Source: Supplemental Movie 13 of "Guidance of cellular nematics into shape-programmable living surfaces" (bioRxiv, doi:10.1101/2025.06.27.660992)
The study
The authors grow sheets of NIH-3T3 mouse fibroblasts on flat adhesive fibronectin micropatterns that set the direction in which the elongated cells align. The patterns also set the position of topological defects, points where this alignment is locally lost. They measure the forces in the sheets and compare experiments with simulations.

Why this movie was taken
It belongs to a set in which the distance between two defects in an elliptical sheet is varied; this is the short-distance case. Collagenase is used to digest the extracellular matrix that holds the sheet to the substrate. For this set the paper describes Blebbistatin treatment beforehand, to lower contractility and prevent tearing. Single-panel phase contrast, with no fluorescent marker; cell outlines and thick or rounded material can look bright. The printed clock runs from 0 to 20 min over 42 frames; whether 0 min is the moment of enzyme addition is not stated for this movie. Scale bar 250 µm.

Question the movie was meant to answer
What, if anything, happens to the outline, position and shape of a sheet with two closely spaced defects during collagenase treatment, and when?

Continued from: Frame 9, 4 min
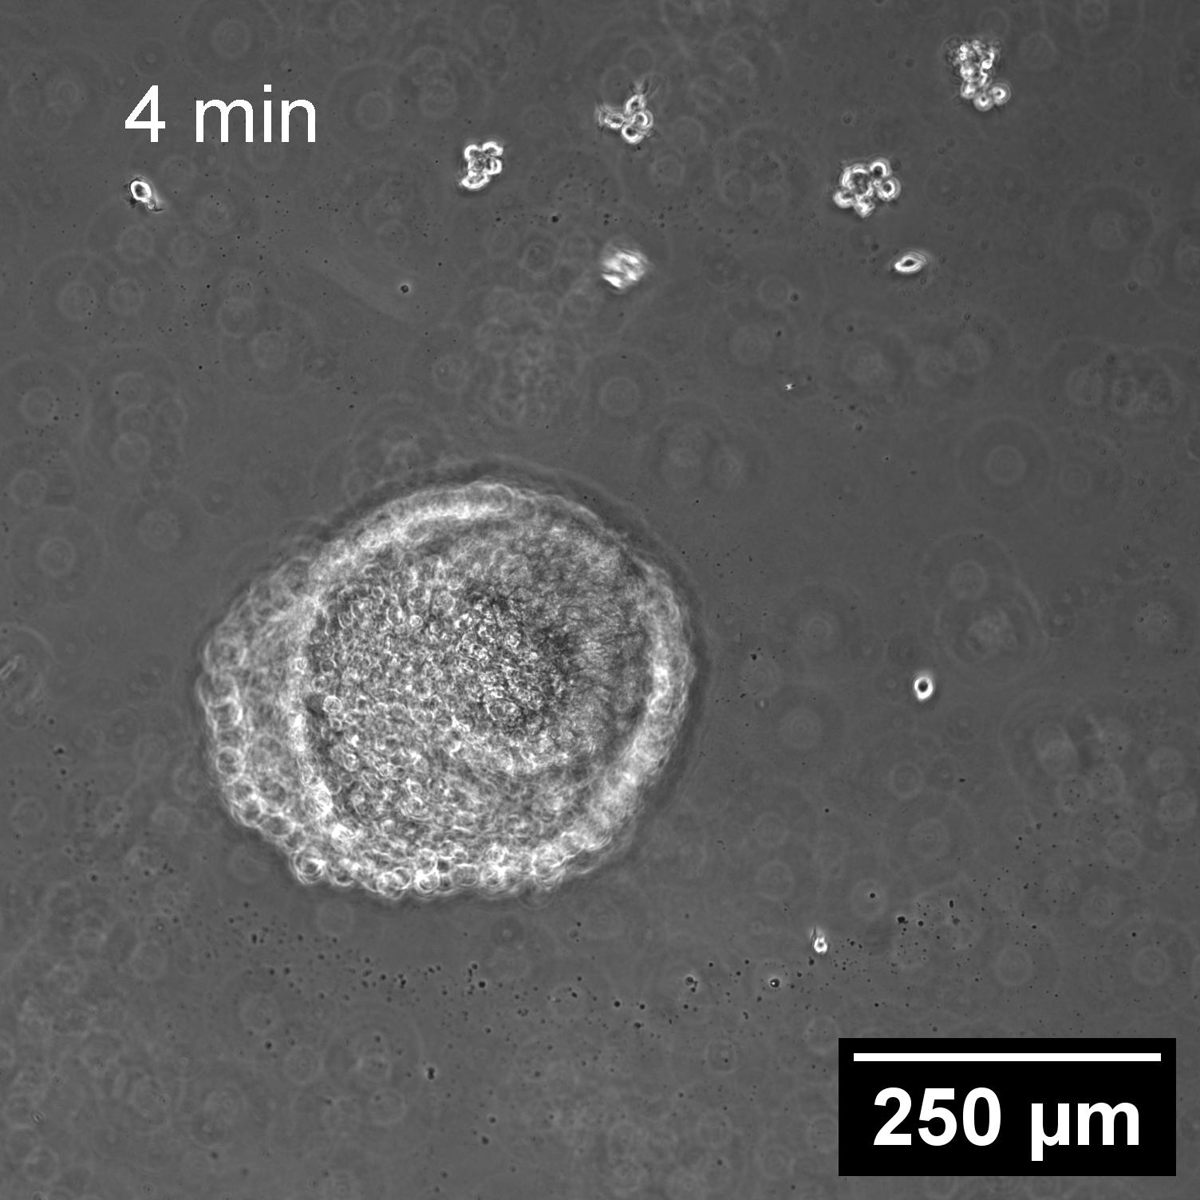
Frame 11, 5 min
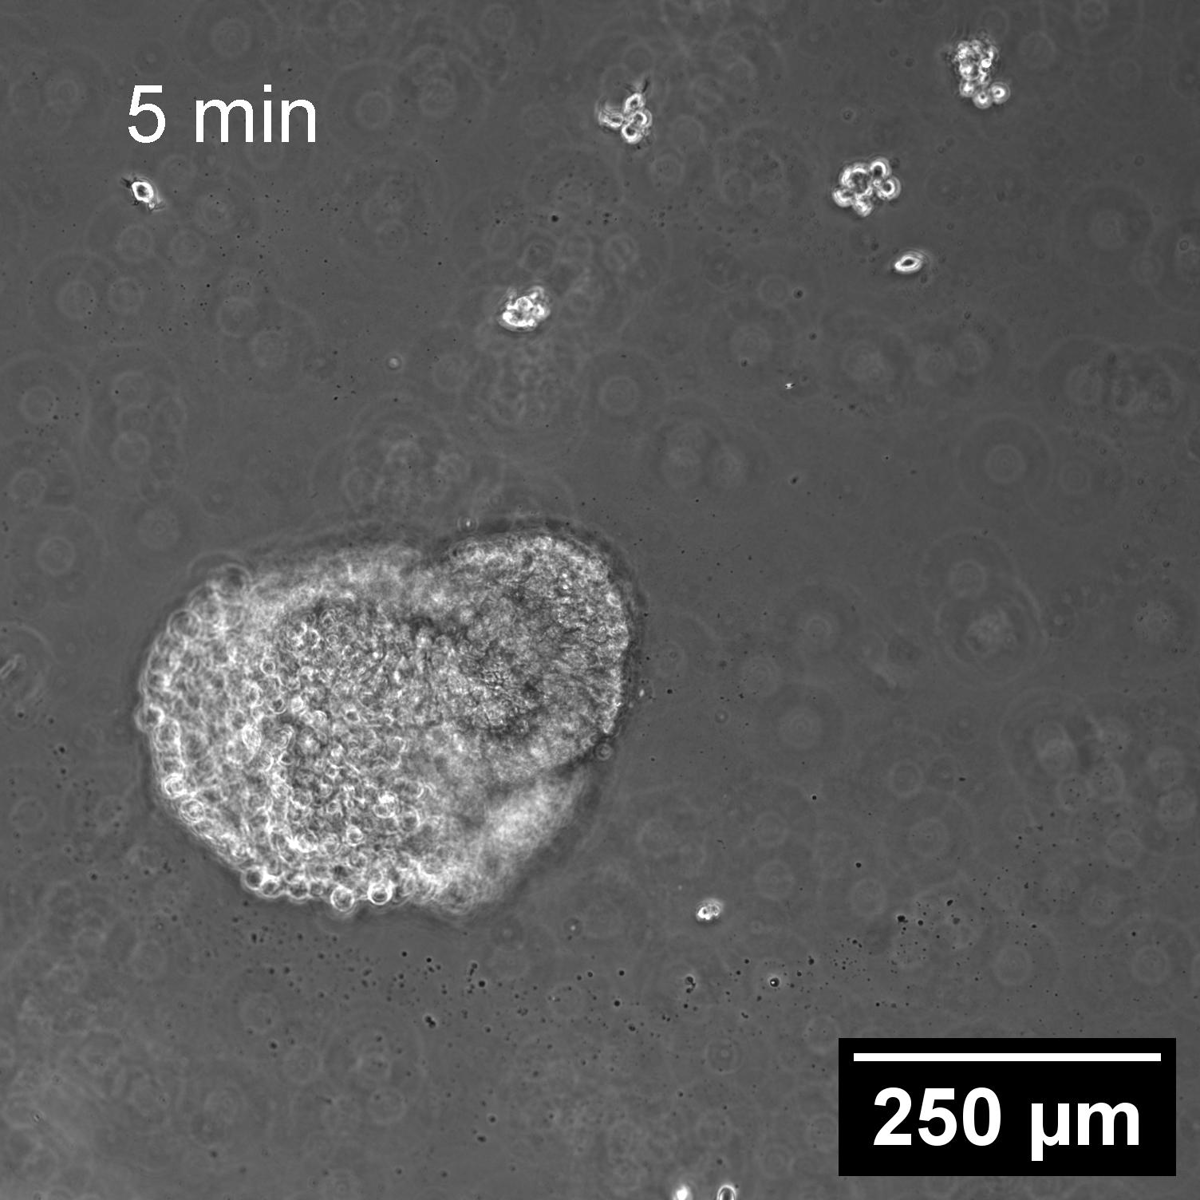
The sheet is now bending into an asymmetric, two-lobed body, and most of the movement is reshaping of its margins, not travel of the whole tissue. Both tips of the outline shift about 50 µm toward the late end, yet cells in the middle move only about 15 µm and those in the early-end half 10 µm or less. The late end's flap therefore seems to swing or unroll outward while the early-end rim folds in. At that early end, the thick rim gives way first on the upper flank: finely textured interior tissue reaches the edge there as a rounded lobe. Dark creases deepen on both sides of it, leaving a remnant of the old rim below the lower one. Uncurling of the rim or tilting of a cup-like body could both do this; without height information these remain guesses. The closed ring was transient, since the late end's ridge also blurs into its beaded flap.

Length stays near 400 µm while the width falls to about 310 µm, a loss that could reflect folding as much as contraction. One loose cluster drifts toward the late end, but a previously stationary cluster detaches and first moves the other way. A single current pushing the sheet would not explain why its middle lags so far behind its margins. Cell–cell cohesion still holds: the lobes remain joined.

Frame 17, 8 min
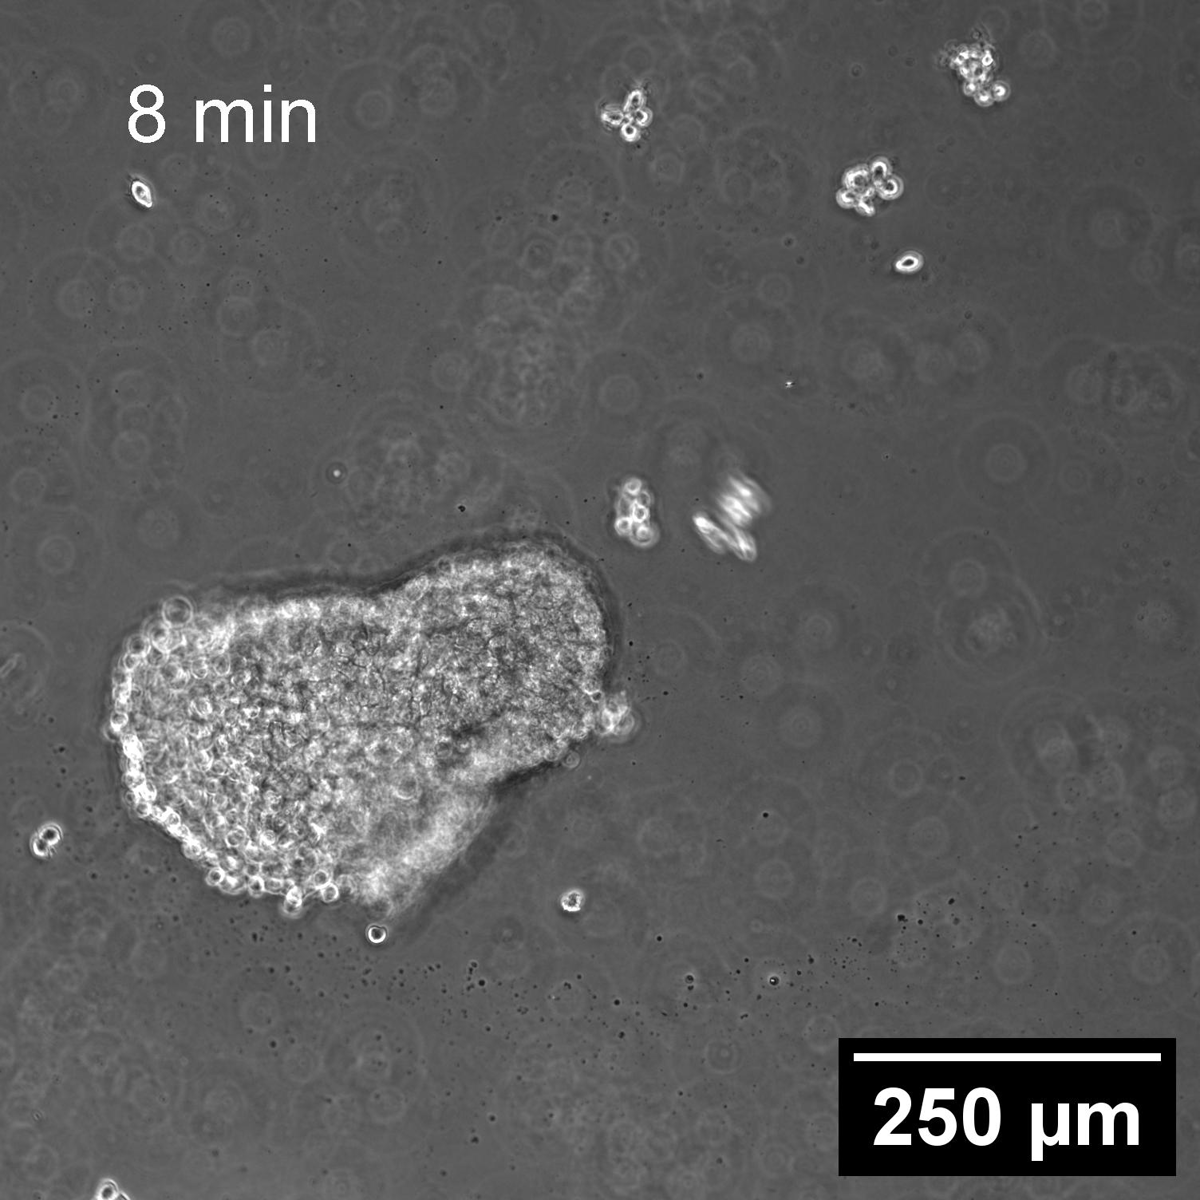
The sheet has settled into a slower phase in which one folded body opens into a smoother but still lopsided, waisted shape. Between 5 and 8 min its projected area falls by only about a tenth, so most of the stored stress has probably already been released. What remains may be slow creep, as rounded cells shift past one another under weak residual myosin pull.

The change is concentrated in the flanks: the upper flank of the late-end lobe and the old rim remnant on the lower side both move inward, the latter by several tens of micrometres, while length stays near 400 µm. The waist therefore narrows and the lower notch deepens from about 10 to 25 µm. Inside, the dark crease between lobes fades and cell texture now runs across it, which favours an unrolling rim over one lobe tipping onto another.

The interior shifts another 15–20 µm toward the late end and the late-end margin about 25–30 µm, most of it before 6 min, so slight drift is combined with continued opening of that end. Loose clusters still move freely. One of these drifts in and touches the early-end margin; it was not shed from the sheet.

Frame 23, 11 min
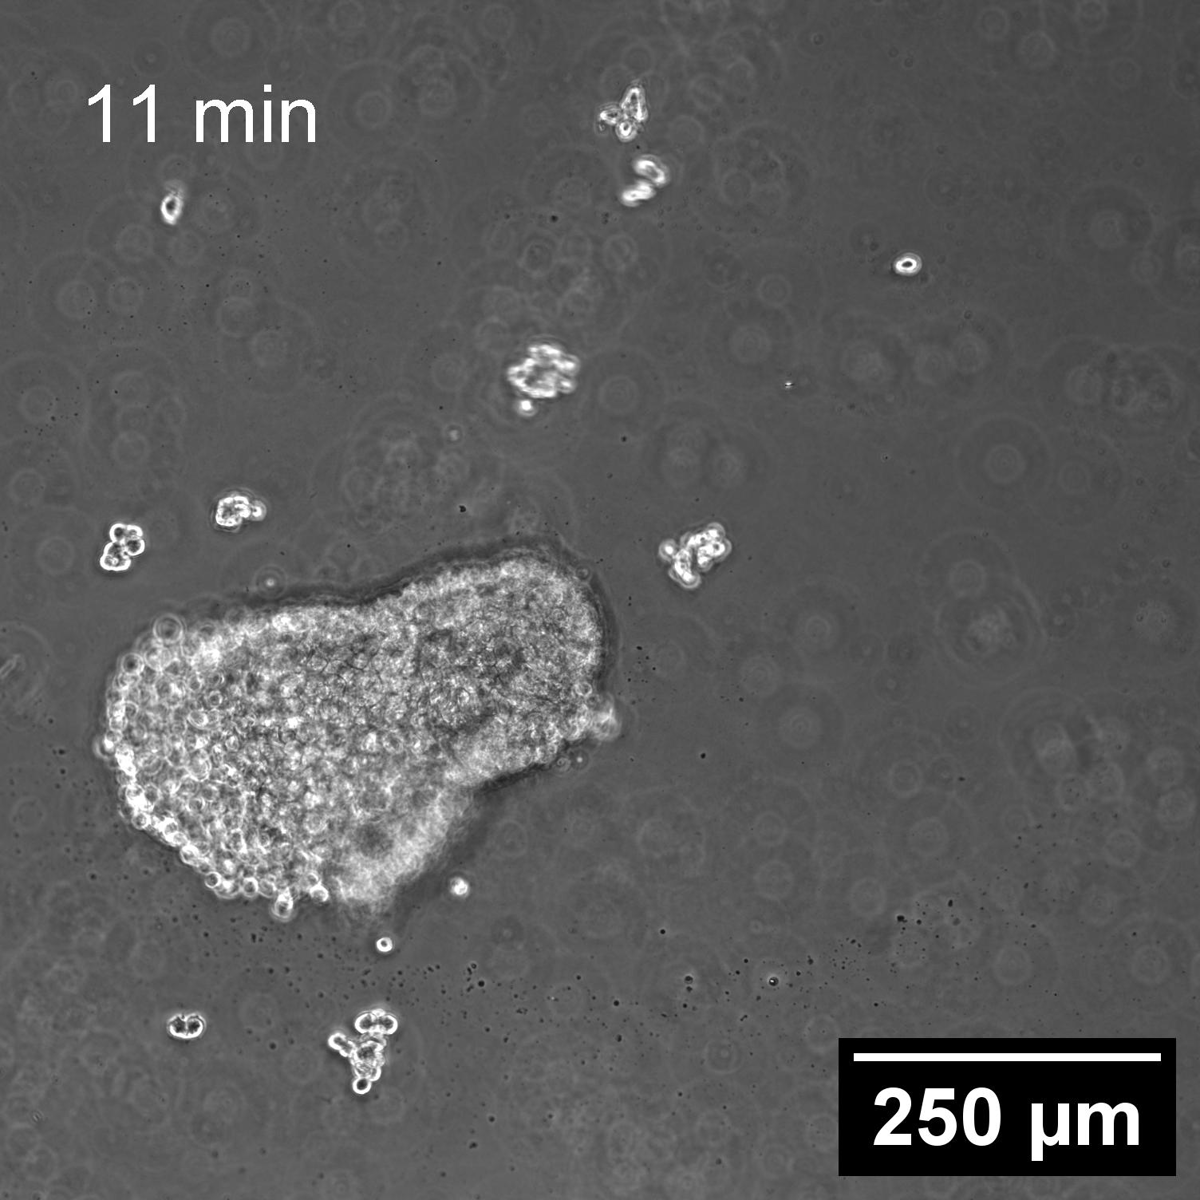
The folded sheet is approaching mechanical rest. In three minutes its length stays near 400 µm and its projected area falls by only a few percent, so most of the tension that drove the early collapse has probably been spent. A small part of the reshaping continues on the lower flank, where the old rim remnant draws in by another 20 µm or so, while the notch beside it keeps about the same depth. The late-end lobe also swings about 10 µm toward the lower flank and creeps outward by about 5 µm, while the early-end lobe stays put; this is slow bending or pivoting, not drift of the whole body.

Within the late-end lobe and toward the waist, cells look rounder and more separate, as expected when they lose matrix contacts, yet they remain packed together. Cell–cell adhesion, perhaps with residual matrix, therefore still outlasts substrate anchorage. Both lobes remain joined, with no tear.

Digestion probably continues nearby: two outside clusters that had held position come away, as does a single cell. Loose clusters travel hundreds of micrometres in differing directions while the sheet barely moves, so flow alone does not determine its position; residual contact or drag may slow it.

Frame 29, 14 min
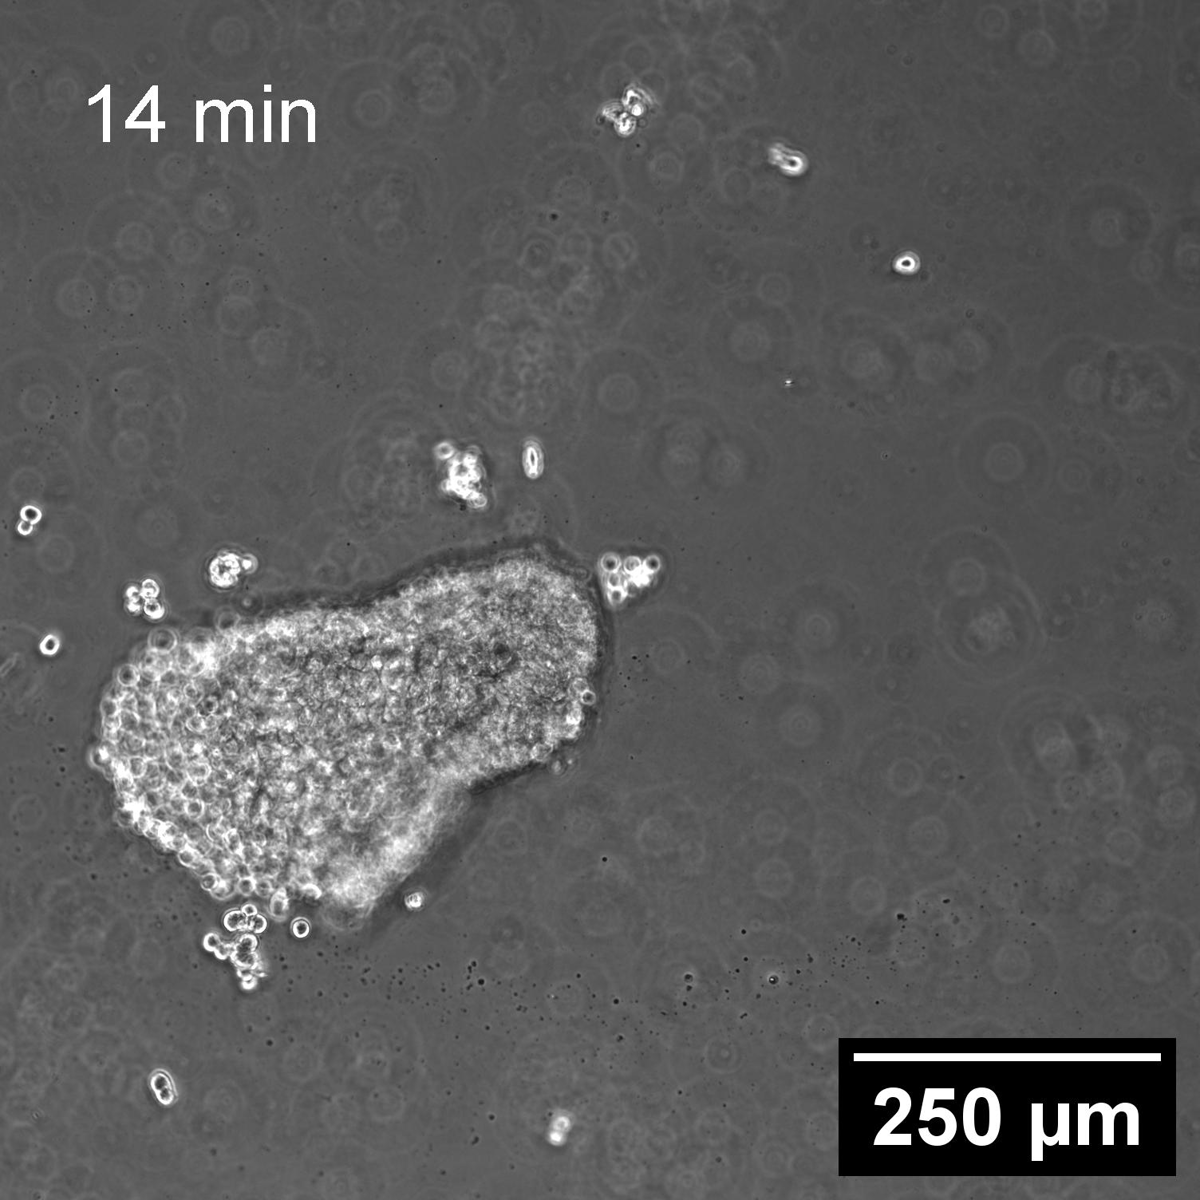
The tissue stays close to mechanical rest, as expected if most of the stored tension has been spent. In three minutes its length stays near 400 µm, its area barely changes and the two-lobed shape persists. The remaining reshaping is again mainly on the lower flank, where the old rim remnant draws in by nearly 20 µm and becomes a narrower, straighter band, and the dark patch within it fades. This fits slow relaxation of a fold by cells shifting past one another, though a change in tilt could look similar. The late-end lobe keeps swinging toward the lower flank, by about 7 µm, while the early-end lobe stays in place.

A small out-of-focus clump at the early-end margin disappears early in the interval. It probably drifted off, and may be the cluster that arrived earlier, so it is weak evidence for shedding. The sheet itself does not tear.

Several loose clusters move toward the sheet from different sides, by about 45–140 µm, while two other small groups stay fixed. Local flow probably carries them; the nearly stationary sheet is not visibly pulling them in.

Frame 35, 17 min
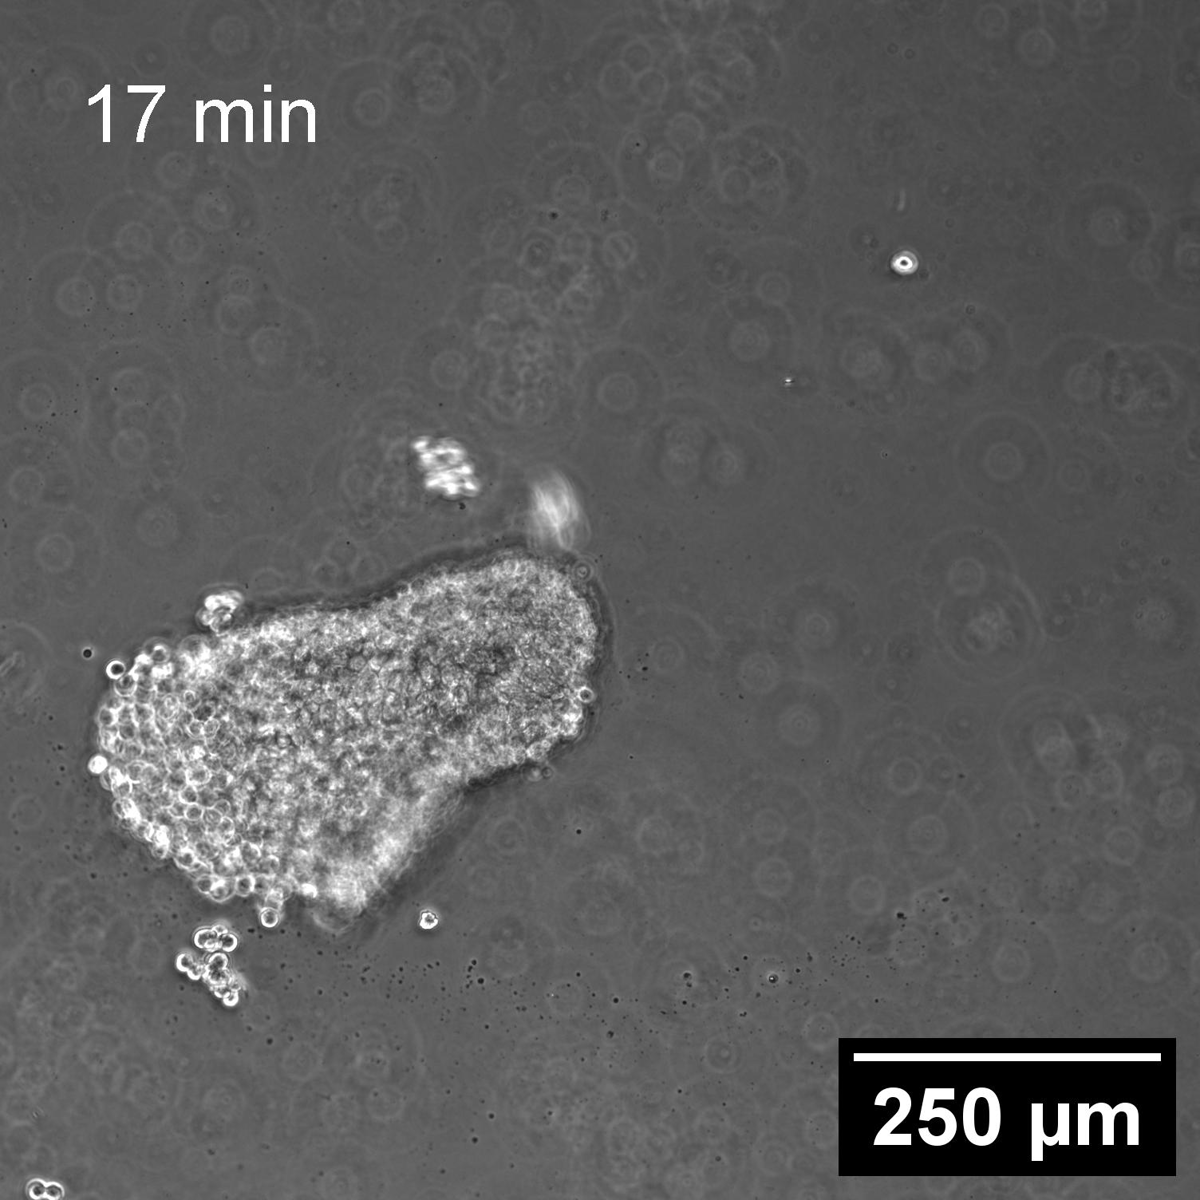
The sheet has nearly stopped reshaping: its length stays near 400 µm, its waist barely changes, and the lower fold draws in by less than 10 µm in three minutes, about half as much as before. With most recoverable tension apparently spent, the two joined lobes look like a nearly stable end shape on this timescale. The late-end lobe still pivots about 5 µm toward the lower flank, so slow creep or a gentle push from the medium continues. Any residual myosin pull is probably too weak to round the body further against the cohesion and stiffness of the folded tissue.

At the late end, cells look slightly rounder and more distinct, consistent with continuing matrix loss, but they remain packed and no tear opens. Several extra beads on that margin are arrivals: a doublet, a single cell and a four-cell cluster drift in from outside and touch it. Bumps there should not be read as shedding. Nor does contact show adhesion: a cluster that had rested against the early-end shoulder lifts out of focus and starts to move off.

A small group that had stayed fixed far from the sheet leaves after about 16 min, so remaining anchorage is still failing. Other clusters move in different directions around the nearly stationary sheet, fitting local flow better than a pull from the tissue.

